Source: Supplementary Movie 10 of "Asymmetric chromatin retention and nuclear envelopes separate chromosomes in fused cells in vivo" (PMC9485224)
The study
The authors work on neural stem cells (neuroblasts) in intact, dissected brains of third-instar Drosophila larvae. They use a laser to fuse neuroblasts with their differentiating daughter cells and ask how chromosomes of different origin are handled in the hybrid cells. They also film ordinary, unfused neuroblasts to learn where chromosomes sit in relation to centrosomes and microtubules.

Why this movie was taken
It belongs to the work on unfused wild-type neuroblasts. The brain was treated with colcemid, a drug that depolymerizes microtubules (25 µg/mL in the methods); the exact time of addition relative to the clock is not given. Cherry::Jupiter (white, labelled Jupiter-mCherry) marks microtubules, including the microtubule organizing center. EGFP::Cid (cyan, labelled Cid-EGFP) marks centromeres. Neighbouring cells carry the same markers. Single panel, spinning-disc confocal; the printed clock runs from 0:00:00 to 0:35:00 (h:mm:ss). Scale bar 1 µm.

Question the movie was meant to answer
Does the position of the centromeres in a neuroblast depend on microtubules?

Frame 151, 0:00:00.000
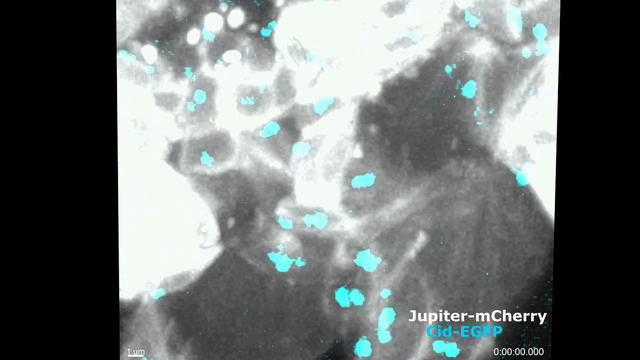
A larval neuroblast is a large stem cell that divides asymmetrically, renewing itself and budding off a small ganglion mother cell that goes on to make neurons or glia. In interphase, other work shows that one centrosome stays active at the apical cortex and organizes a microtubule aster, which helps the cell keep its division axis from one cycle to the next. Centromeres lie inside the nucleus, so any hold that microtubules have on them must act across the nuclear envelope, probably through linker proteins. Colcemid tests this: if microtubules hold centromeres in place, the clusters should drift or disperse as the polymer is lost; if chromatin or the envelope holds them, they should stay.

At clock zero, polymer still appears to be present. Jupiter marks straight bundles through the large, dim cells, probably neuroblasts, and one short bundle ends in a brighter knob that may be an organizing center. The saturated neighbouring tissue is too bright to resolve its microtubules. Cid is gathered into compact clumps, often one or two per small cell, so many centromeres are grouped rather than spread through the nuclei. Some clumps lie beside bundles, but this single view cannot show attachment, and I cannot assign every clump to a cell.

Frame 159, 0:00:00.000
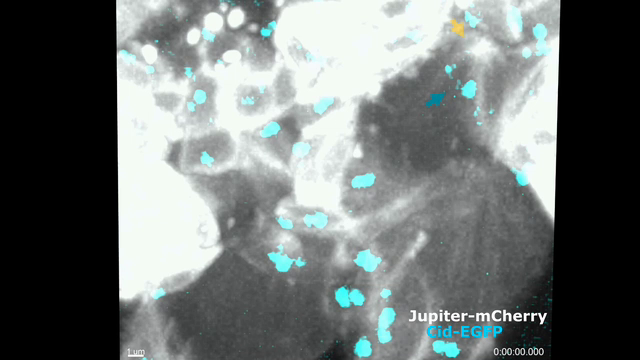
No biological time passes here: the clock stays at zero, and the cells and both markers are unchanged. The authors' two pointers now single out the pair to follow, a bright Jupiter focus that they label as the neuroblast's apical microtubule organizing center, and the large Cid clump about 3 µm away. The knobbed bundle I suggested earlier is therefore not the organizing center under study.

From the focus, a Jupiter-rich band runs inward and passes right beside the clump. The large dark area next to it is probably the nucleus, which excludes Jupiter, so the centromeres seem to gather at the nuclear edge facing the organizing center, with a few smaller Cid spots nearby. That fits microtubules pulling or holding centromeres through the envelope, but a leftover arrangement from the last anaphase, when centromeres led toward the pole, would look the same. Losing the band under colcemid should help separate these.

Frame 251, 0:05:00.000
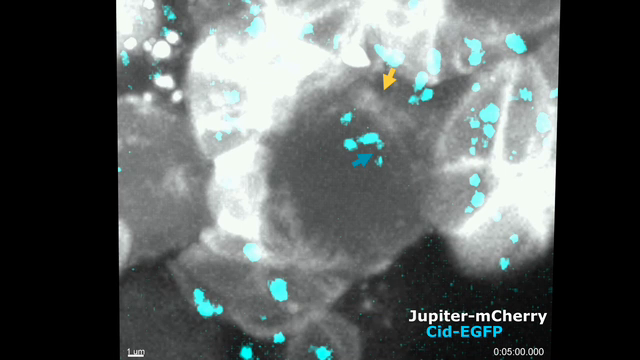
The neuroblast's organizing center is losing Jupiter, as expected if colcemid ties up free tubulin and the aster shrinks as its dynamic microtubules fall apart without being replaced. The focus is still compact and bright at 1 minute but is a faint smear by 5 minutes, with only a weak band running from it. In a neighbouring large cell a diffuse Jupiter patch, perhaps a second organizing center, dims after 2.5 minutes but is still there at 5. The tissue drifts and the focal plane shifts, so part of the neuroblast's loss may be optical; the disappearance of the knobbed bundle in particular cannot be credited to the drug.

The centromeres loosen over the same period. The main Cid clump breaks into several spots by about 3.5 minutes and partly rejoins by 5, inside a dark nucleus that still excludes Jupiter, and always on the side facing the weakened focus, roughly 2–3 µm from it. Relaxing tension through the envelope is one explanation. Another is approaching mitosis: in an untreated neuroblast filmed for the same study, the apical cluster also opens into separate spots before the envelope breaks down. A changed optical section could add to either.

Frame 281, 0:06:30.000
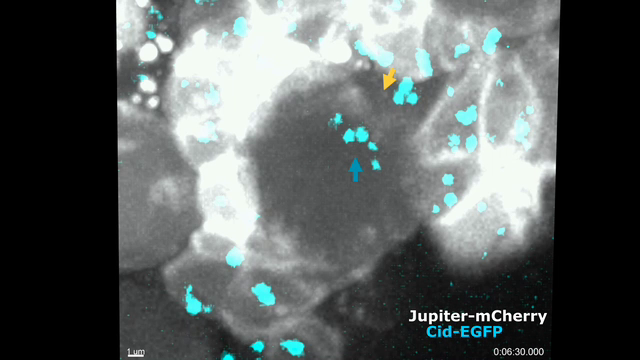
The neuroblast's centromeres keep losing their grouping as its aster fades. What was still an elongated Cid clump at 5 minutes is separate spots by 5.5 minutes, and these stay apart through 6.5 minutes in a loose arc of about five, spanning nearly 4 µm. The organizing center is only a faint haze, and the weak Jupiter band running from it is now hard to make out, so little polymer probably remains to gather the centromeres.

The arc still lies on the organizing-center side of the nucleus, about 2.5 µm from the haze, so loss of clustering is so far clearer than loss of position. The nucleus still excludes Jupiter, so its envelope is probably intact, and ties to the envelope could hold the arc there. Loosening alone does not single out the drug, because an untreated neuroblast from the same study shows a similar apical arc of five or six spots for several minutes before envelope breakdown. Cid clumps in neighbouring cells merge and separate within a minute, so focus can also mimic splitting.

Bright straight Jupiter arms between the smaller neighbours meet at one saturated body and follow the borders of rounded cells, so they are probably thin parts of a bright cell wedged between them, and no guide to drug-resistant microtubules.

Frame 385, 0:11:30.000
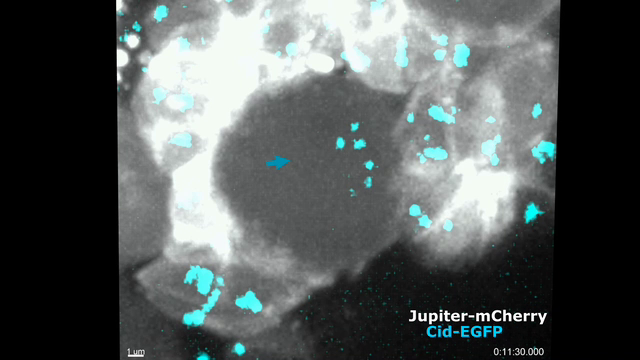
The neuroblast's centromeres now lose position as well as grouping, which the previous frame had not shown. The organizing-center haze is barely visible at 7 minutes and gone by 8. Until about 9.5 minutes the Cid spots still sit toward the former organizing center, splitting and regrouping. By 10.5 minutes they lie along the flank, and by 11.5 minutes six separate spots form a loose column over about 4 µm, deeper in the cell. Allowing for tissue drift, their centre is probably about 4 µm from the former organizing center, up from 2.5.

The nucleus changes too. Its darkness relative to the cytoplasm weakens at 8 minutes and is gone by about 9, just before the spots leave their side, so the envelope has probably become permeable as the cell enters mitosis. The position loss therefore has two possible causes, missing microtubules and envelope breakdown; in an untreated neuroblast of the same study centromeres also leave the apical side at that moment. The vanished aster is the clearer drug effect, since an untreated neuroblast keeps a bright apical focus through this transition. Focus may contribute.

A neighbouring large cell keeps a compact Jupiter focus until about 9.5 minutes, so drug action or focus differs between cells. The bright arms between the smaller neighbours thin by 11.5 minutes, through retraction or focus.

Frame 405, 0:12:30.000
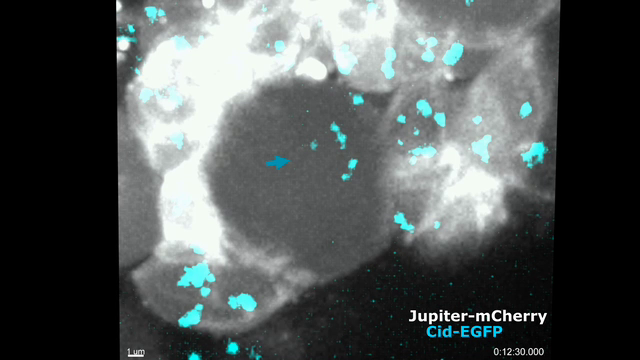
The neuroblast's centromeres stay scattered, with no sign of regrouping and no Jupiter focus reappearing. At 12 minutes the lower spots of the column briefly sit closer together. By 12.5 minutes there are small pairs, one spot about 1 µm deeper in the cell after allowing for tissue drift, and another near the cortex. That cortical spot appears abruptly about where a neighbour's clump sat until 8 minutes, so it probably belongs to the neighbour and should not be counted in the spread.

This reshuffling without shared direction fits chromatin moving freely, and a simple nuclear rotation would fit it less well. The cell's middle is now as bright in Jupiter as the surrounding cytoplasm, so the nuclear boundary seen earlier has not returned. With the envelope probably permeable and no spindle forming, nothing visible holds the centromeres. A Cid clump in a smaller neighbour also splits, so optical sectioning still contributes. Dense Jupiter persists among the smaller neighbours, but whether as polymer is unclear.

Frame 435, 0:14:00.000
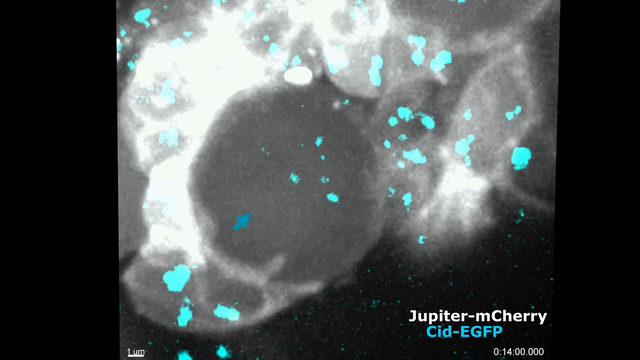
The neuroblast's centromeres keep wandering without microtubules to gather them, and they now spread in depth as well as across the cell. At 13 to 13.5 minutes the Cid spots still form a broken column. By 14 minutes that column has opened into about five separate, mostly smaller and dimmer spots over some 3.5 µm, their centre shifted about 1 µm farther from the former organizing center after correcting for tissue drift. The dimming probably means some centromeres are leaving the optical section, so counts are unreliable. The spot near the cortex fades too, as a neighbour's clump leaving the section would.

No Jupiter focus returns. Instead the middle of the cell becomes brighter in Jupiter than the surrounding cytoplasm by 14 minutes, the reverse of the early dark nucleus. Free tubulin pools this way in the nuclear space of colchicine-treated fly embryos after envelope breakdown (PMC4114980), so the neuroblast has probably entered mitosis.

In a smaller neighbour, a large Cid clump stays compact, even rounder. If the drug acts equally there, its clustering may rest on chromatin contacts rather than microtubules. The bright body wedged between other neighbours has shrunk and lost most of its arms, through retraction, polymer loss or focus.

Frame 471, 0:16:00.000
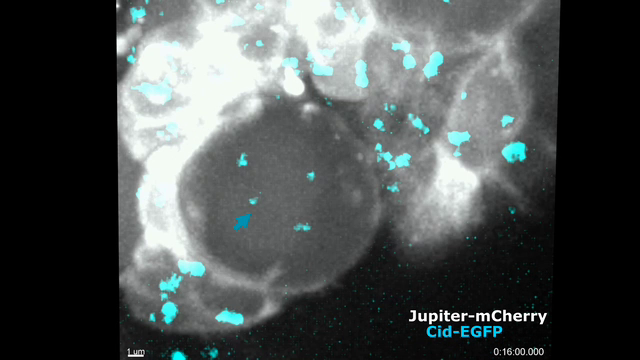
The neuroblast's centromeres are spreading further, now with no shared side of the cell. By 15 minutes three well-separated Cid spots form a triangle. A fourth appears on the opposite flank by 15.5 minutes and persists, so at 16 minutes four spots surround the cell's middle, each about 2.5–3.5 µm from its nearest companion and together spanning about 5.5 µm. The fourth probably entered the optical section, since a faint spot lay nearby at 14 minutes, so part of this widening may come from focus.

Jupiter now clearly pools in the middle of the cell, in a disc roughly 6 µm across that is about a third brighter than the cytoplasm beside it and holds no fibres. The spots lie within this disc or near its rim. With the rounder cell, this makes mitosis with a permeable nuclear envelope and no spindle the most likely state: free tubulin and Jupiter gather where a spindle would form, and condensed chromosomes scatter. A two-lobed Cid spot could then be sister centromeres, though this is a guess. Small patches at the margin show no radiating bundles and may belong to neighbours.

The compact clump in the small neighbour breaks apart from 14.5 minutes, weakening my suggestion that chromatin contacts alone hold it.

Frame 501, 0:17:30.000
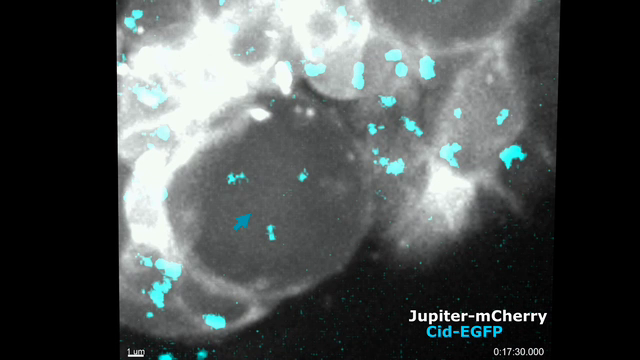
The neuroblast's centromeres stay dispersed and go on moving independently, with no return to a common side. The spot nearest the cell's middle is present at 16.5 minutes but missing by 17, when the upper group has become a pair with roughly twice the Cid signal area. The middle spot has therefore probably swung about 1.5–2 µm to join that group, although a swap in the optical section would look alike. The remaining three groups form a triangle with sides of about 4 µm. After allowing for tissue drift, two have moved roughly 1 µm in different directions while the third barely shifts, which argues against the chromosomes turning as one rigid body.

The upper group then becomes a linked chain, and the lower one becomes a doublet. These could be sister centromeres in condensed chromosomes, or different centromeres meeting by chance. The Jupiter disc in the cell's middle is still present but weaker, which fits continuing mitosis without a spindle.

At the cell's margin, a compact, bright Jupiter focus appears by 17 minutes and elongates by 17.5. It has no visible aster and the centromeres do not gather toward it, so it may be a centrosome remnant or a neighbour's structure entering focus rather than recovery.

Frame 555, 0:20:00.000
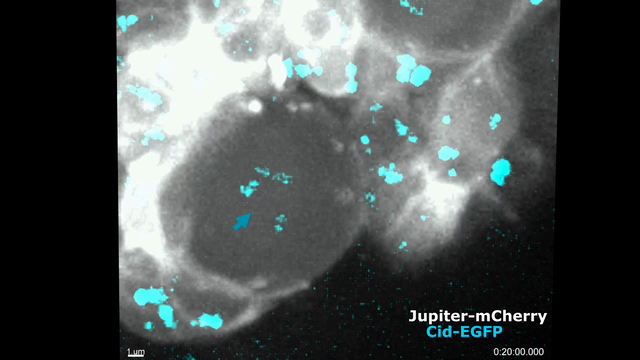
The neuroblast's centromeres have drifted closer together, but this does not look like microtubule-driven regrouping. The wide Cid triangle, about 4 µm per side, holds until 18 minutes. It then tightens, a fourth spot appears near the cell's middle at 19 minutes, and by 20 minutes three spots lie within about 2 µm of one another, with a fainter pair 2–3 µm away. Dispersal is therefore not a steady outward spread. Wandering, untethered chromatin can gather by chance, and the changing spot count shows that focus contributes.

The compact Jupiter focus at the margin rounds up and persists, so it was not a passing flash, but it grows no visible aster. The group's centre stays roughly 5 µm from it, which argues against renewed pulling. The Jupiter disc in the cell's middle fades toward the level of the cytoplasm, but no dark nucleus re-forms around the centromeres, so there is no sign that the cell has left mitosis. No chromosome alignment or separation is evident either, as expected in arrest.

In a small neighbour, separate Cid clumps touch by 18.5 minutes and stay together, perhaps through chromatin contact or overlap in depth.

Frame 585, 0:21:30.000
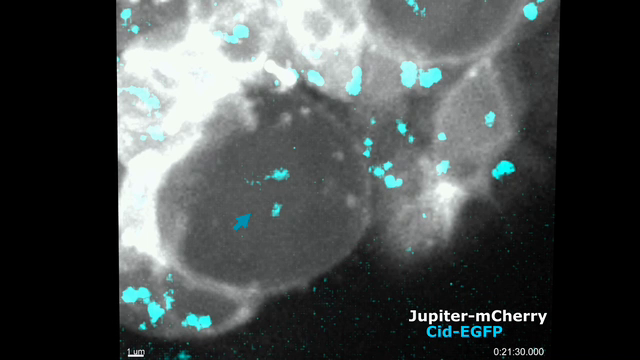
The neuroblast's centromeres keep shifting without microtubules to anchor them, but fewer now lie in view. The left Cid spot of the close trio is still present at 20.5 minutes, fades by 21, and leaves only a faint trail by 21.5. The upper spot then brightens, and the lower pair becomes a single compact spot. These two remaining groups sit about 2.3 µm apart, slightly closer than before. Centromeres moving in depth, with some overlapping, explain this better than true regrouping, and a changed optical section could contribute.

The compact Jupiter focus at the margin disappears between 20.5 and 21 minutes, as the cell edge beside it also changes shape, so it probably left focus or belonged to a neighbour. It lasted only a few minutes, which weakens the case for a recovering organizing center. The centromeres show no matching change in direction when it goes.

In the neighbours, touching Cid clumps also draw slightly apart, so the contact noted earlier was not lasting.

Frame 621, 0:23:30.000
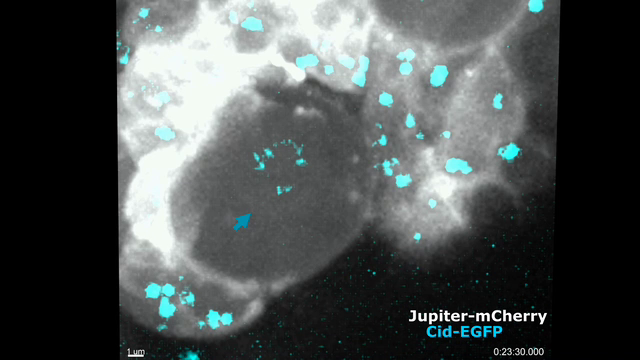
The neuroblast's centromeres open out again, so the tightening seen up to 21.5 minutes did not last. At 22 minutes the upper Cid spot and its faint trail become a thin strand about 2.5 µm long. By 22.5 minutes the strand has broken into several small spots, which then bend into an arch about 3 µm wide, with a small pair some 2 µm deeper. This supports my reading that centromeres had been leaving focus or overlapping rather than regrouping. The smaller, dimmer spots suggest that each group holds several centromeres, loosely joined by chromatin and free to shift.

The arch probably traces condensed chromosomes in arrested mitosis, given the Jupiter that pooled around them earlier and the nuclear outline that never returned; without a chromatin marker this stays an inference. Small Jupiter patches near the margin brighten and then merge into a short bar, without visible fibres reaching the centromeres. After correcting for drift, the group moves little toward them, so renewed pulling is unlikely. Neighbouring cells' touching Cid clumps also separate further.

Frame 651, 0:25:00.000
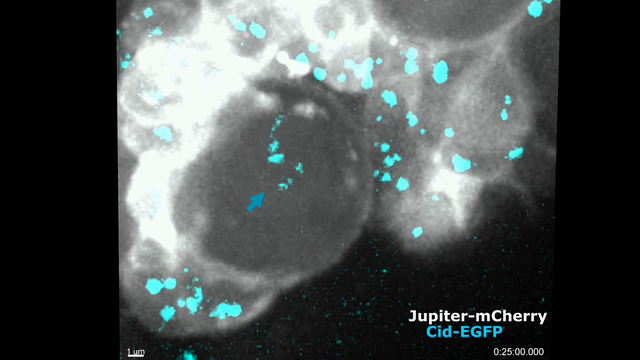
The neuroblast's centromeres keep rearranging without microtubules to hold them, and the arch seen at 23.5 minutes does not last. By 24 minutes its left side has drawn into a branched cluster. At 24.5 minutes this cluster is two brighter spots under a faint arc, and by 25 minutes the Cid signal forms a strand about 2.5 µm long reaching toward the margin, with small spots trailing 1–2 µm from its inner end. The larger left spots shift inward by about 1 µm while the deeper group barely moves. Such uneven motion fits loosely joined chromatin, partly moving through the optical section, better than one shared pull.

A compact Jupiter focus brightens at the margin by 24.5 minutes, then dims and broadens beside the existing bar. The strand's outer end lies about 1.5 µm from these patches, so a local remnant tether is possible. No fibre bridges the gap, though, and the brighter centromeres do not follow, so recovery of the aster remains unlikely. Cid clumps in the small neighbour also split and regroup.

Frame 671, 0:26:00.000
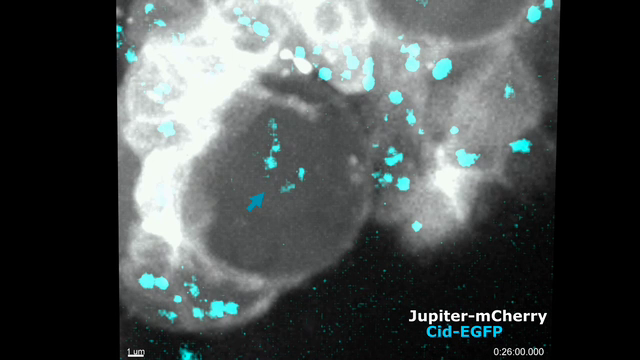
The neuroblast's centromeres keep their new arrangement for the first time in several minutes, but it moves loosely rather than being held. The Cid strand, still about 2.5–3 µm long, swings at its outer end by roughly 1 µm at 25.5 minutes and partly back by 26, while its inner end shifts only about 0.3 µm. Such pivoting fits several centromeres strung along connected chromatin. The deeper group barely moves; its small spots join into a short rod, then dim, perhaps as they leave focus.

The margin's Jupiter patches become a beaded row and then a thinner, fainter bar, with no fibre to the strand. The outer end first swings away from the bar, which weakens the remnant tether I suggested. Similar patches lie along another flank of the cell, so these are probably not specific to an organizing center. In the small neighbour, one Cid pair stays together while other clumps fragment or dim.

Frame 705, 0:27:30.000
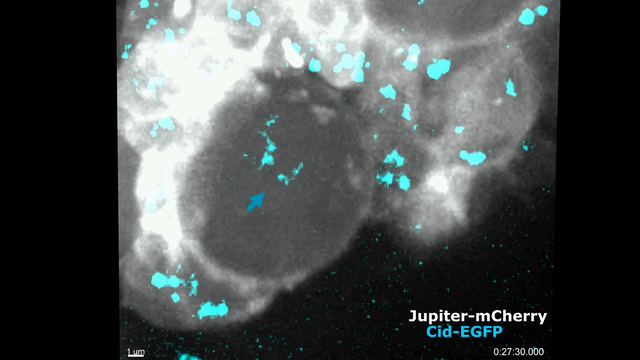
The neuroblast's centromeres largely keep the two-part arrangement seen since 25 minutes, remaining scattered rather than returning to a common side. The Cid strand still spans about 3 µm but bends and beads along its length. The deeper group changes from separate spots to a rod by 27 minutes, then a thin curved line. The gap between them narrows by roughly half a micrometre, while the whole set shifts about as much as the tissue drifts. Local flexing of connected chromatin explains this better than directed transport; overlap in depth could contribute.

The marginal Jupiter bar breaks into beads by 26.5 minutes, leaves a faint spot at 27, then broader patches by 27.5. The centromeres do not follow these changes and no fibre connects them, further weakening the remnant-tether idea.

In a small neighbour, the bright Jupiter's pointed extensions blunt, perhaps through polymer loss or a focal change. A Cid clump farther out dims, returns, then nearly disappears, so focus is still affecting the counts.

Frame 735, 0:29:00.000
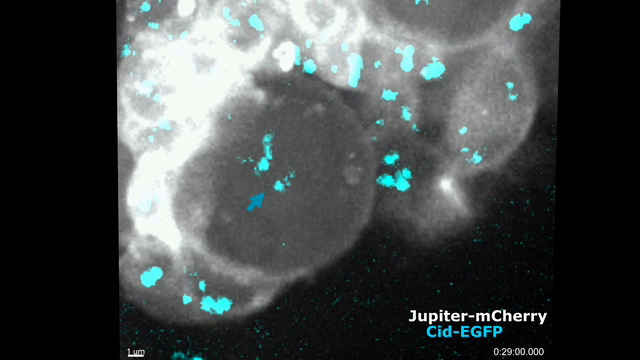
The neuroblast's centromeres stay in two loose groups that tighten individually without returning to their original side. The Cid strand shortens from about 3 to 2.2 µm, mostly because its outer end retreats inward or fades, while the deeper curved line contracts to a compact spot with a small tail. The gap between the groups stays near 1.3 µm, so each group folding on its own chromatin, or partly leaving focus, fits better than a shared pull.

A compact Jupiter focus flares at the margin at 28 minutes and is gone by 28.5. The strand's outer end lies farther from that margin by 29 minutes, again giving no support for a tether there.

Among the small neighbours, the saturated Jupiter body with pointed arms, in view since the first minutes, narrows to a point with one straight ray. It probably is the same wedged cell being cut nearer its edge, so it does not show surviving microtubules. Cid clumps join in one neighbour and fragment in another, without a common trend.

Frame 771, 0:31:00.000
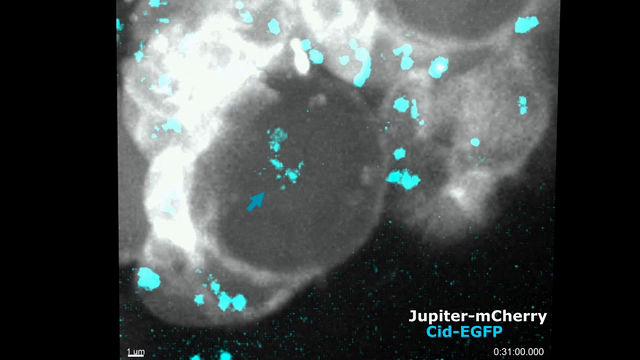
The neuroblast's two loose centromere groups now blend into one broken chain, still without an aster to gather them. The Cid strand first thickens at 29.5 minutes, becomes a line of separate beads by 30.5, then breaks by 31 minutes into a hazy outer cluster and an inner fragment about 1 µm from the deeper group. That group splits into two spots about 1 µm apart, briefly shows mainly one, and ends as several small spots. The chain spans nearly 4 µm, so the tightening I described at 29 minutes was temporary.

After allowing for tissue drift, the centromeres' overall position barely changes, which fits chromatin flexing locally without directed pull; the hazier outer cluster is probably partly out of focus. Jupiter patches at the margin stay blurred, with no fibres reaching inward.

Among the small neighbours, the Jupiter ray shortens by 29.5 minutes and its bright point blurs by 31, as a wedged cell passing out of the optical section would. Joined Cid clumps in another neighbour separate by 30 minutes and stay apart.

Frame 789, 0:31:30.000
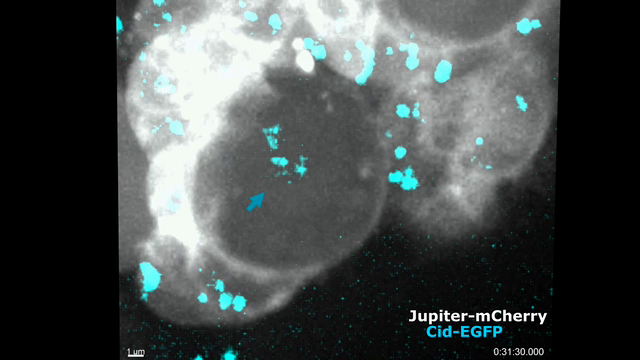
The neuroblast's centromeres go on shifting locally, with no aster to hold or gather them. In this single half-minute step the broken chain resolves into three Cid groups that move differently: the hazy outer cluster becomes a small, sharper triangle slightly farther outward, the inner fragment brightens but barely moves, and the deeper group shifts about 0.5 µm sideways after allowing for tissue drift. That opens the gap between the last two to nearly 1.5 µm. Unequal movements over a distance this short fit flexing chromatin better than one pull or rigid rotation of the nucleus, though the sharper outer cluster and dimmer trailing spots suggest that depth contributes.

A rounded Jupiter patch near the upper margin splits into two fainter spots, while another by the opposite flank hardly changes. Neither sends visible fibres inward, and the centromeres do not converge on either, so neither is acting as a recovered organizing center. Most Cid clumps in the neighbours hold their positions, changing mainly in outline.

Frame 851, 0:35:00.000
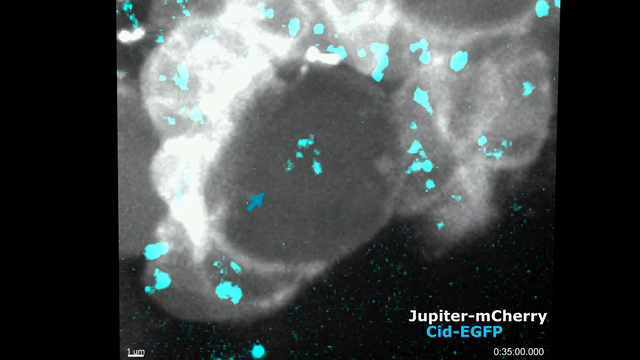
The neuroblast's centromeres end the movie still in several loose groups, with no aster rebuilt to collect them. The Cid chain packs more tightly at 32.5 minutes, opens into a column by 33.5, becomes an angled strand at 34.5, and by 35 is an arc of smaller spots spanning about 2.2 µm, down from just over 3. Its centre moves under 1 µm after allowing for tissue drift, so chromatin flexing and loss of spots from focus explain this better than renewed pulling. The upper marginal Jupiter patch fades without the centromeres responding.

In a small neighbour, a large Cid clump is two by 33.5 minutes and stays so. A sharp Jupiter band in another neighbour appears, then weakens, probably through focus.

Over 35 minutes, the aster disappears, then grouping and position are lost, and no spindle, alignment or anaphase follows. An untreated neuroblast of the same study goes from envelope breakdown to anaphase in about 8 minutes, while this one shows none in over 20, so it is probably arrested in mitosis. That order agrees with microtubule-dependent placement, but mitotic entry alone could also loosen and scatter the centromeres.

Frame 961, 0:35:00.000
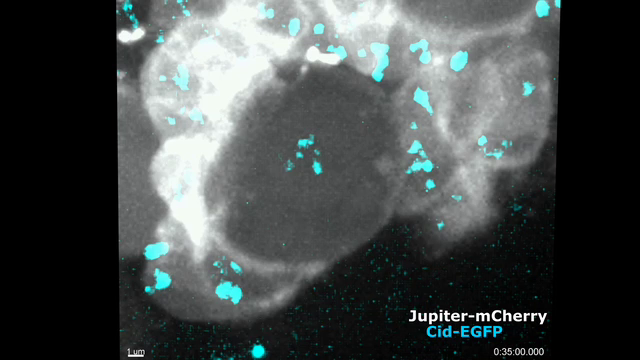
No biological time passes here: the clock stays at 35 minutes, and the neuroblast and its neighbours are unchanged, with only the authors' pointer gone. The neuroblast's final state is therefore the one already described, with several small Cid groups in a loose arc inside a cell filled by diffuse Jupiter, and no aster.

The Jupiter history limits what the positions can tell us. The dark nucleus of the first minutes was gone by about 9 minutes and its place became brighter than the cytoplasm from 14 to 18, so the envelope very probably opened and the cell arrested in mitosis. The late wandering then says little about interphase anchoring. The early loosening is not clean evidence either, since untreated neuroblasts also separate their centromeres, still on the apical side, in the minutes before envelope breakdown.

Very bright, short Jupiter bodies still lie between cells. They are possibly midbody remnants, whose bundled microtubules resist such drugs in other cells, but the one above the neuroblast looked round in the first minutes and bar-shaped later, so other debris is equally possible.

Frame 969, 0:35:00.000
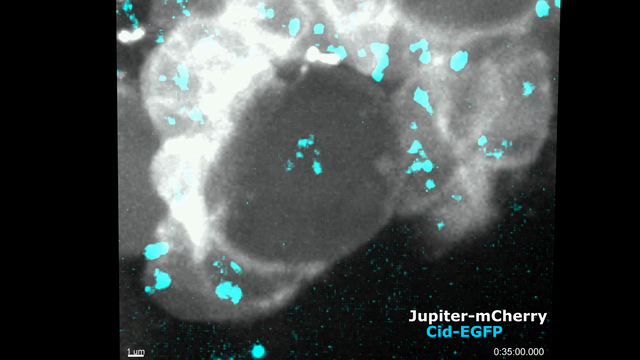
No biological time passes here: the clock stays at 35 minutes, and the neuroblast, its loosely grouped centromeres and its neighbours are unchanged. The neuroblast therefore ends with no visible aster and no regathered centromeres, but this held image is not evidence that the arrangement has become stable.

A neighbour adds to the evidence on the neuroblast's nuclear envelope. In the small cell beneath the neuroblast, the Cid clumps lie in a darker zone bordered by brighter Jupiter, probably a nucleus that still excludes the marker. The neuroblast's centromeres sit in Jupiter as bright as the rest of its cytoplasm, with no such zone around them. Because exclusion can still be seen elsewhere in this optical section, the contrast supports what the earlier pooling of Jupiter already suggested, a permeable envelope in arrested mitosis, although the two cells may be cut at different depths.

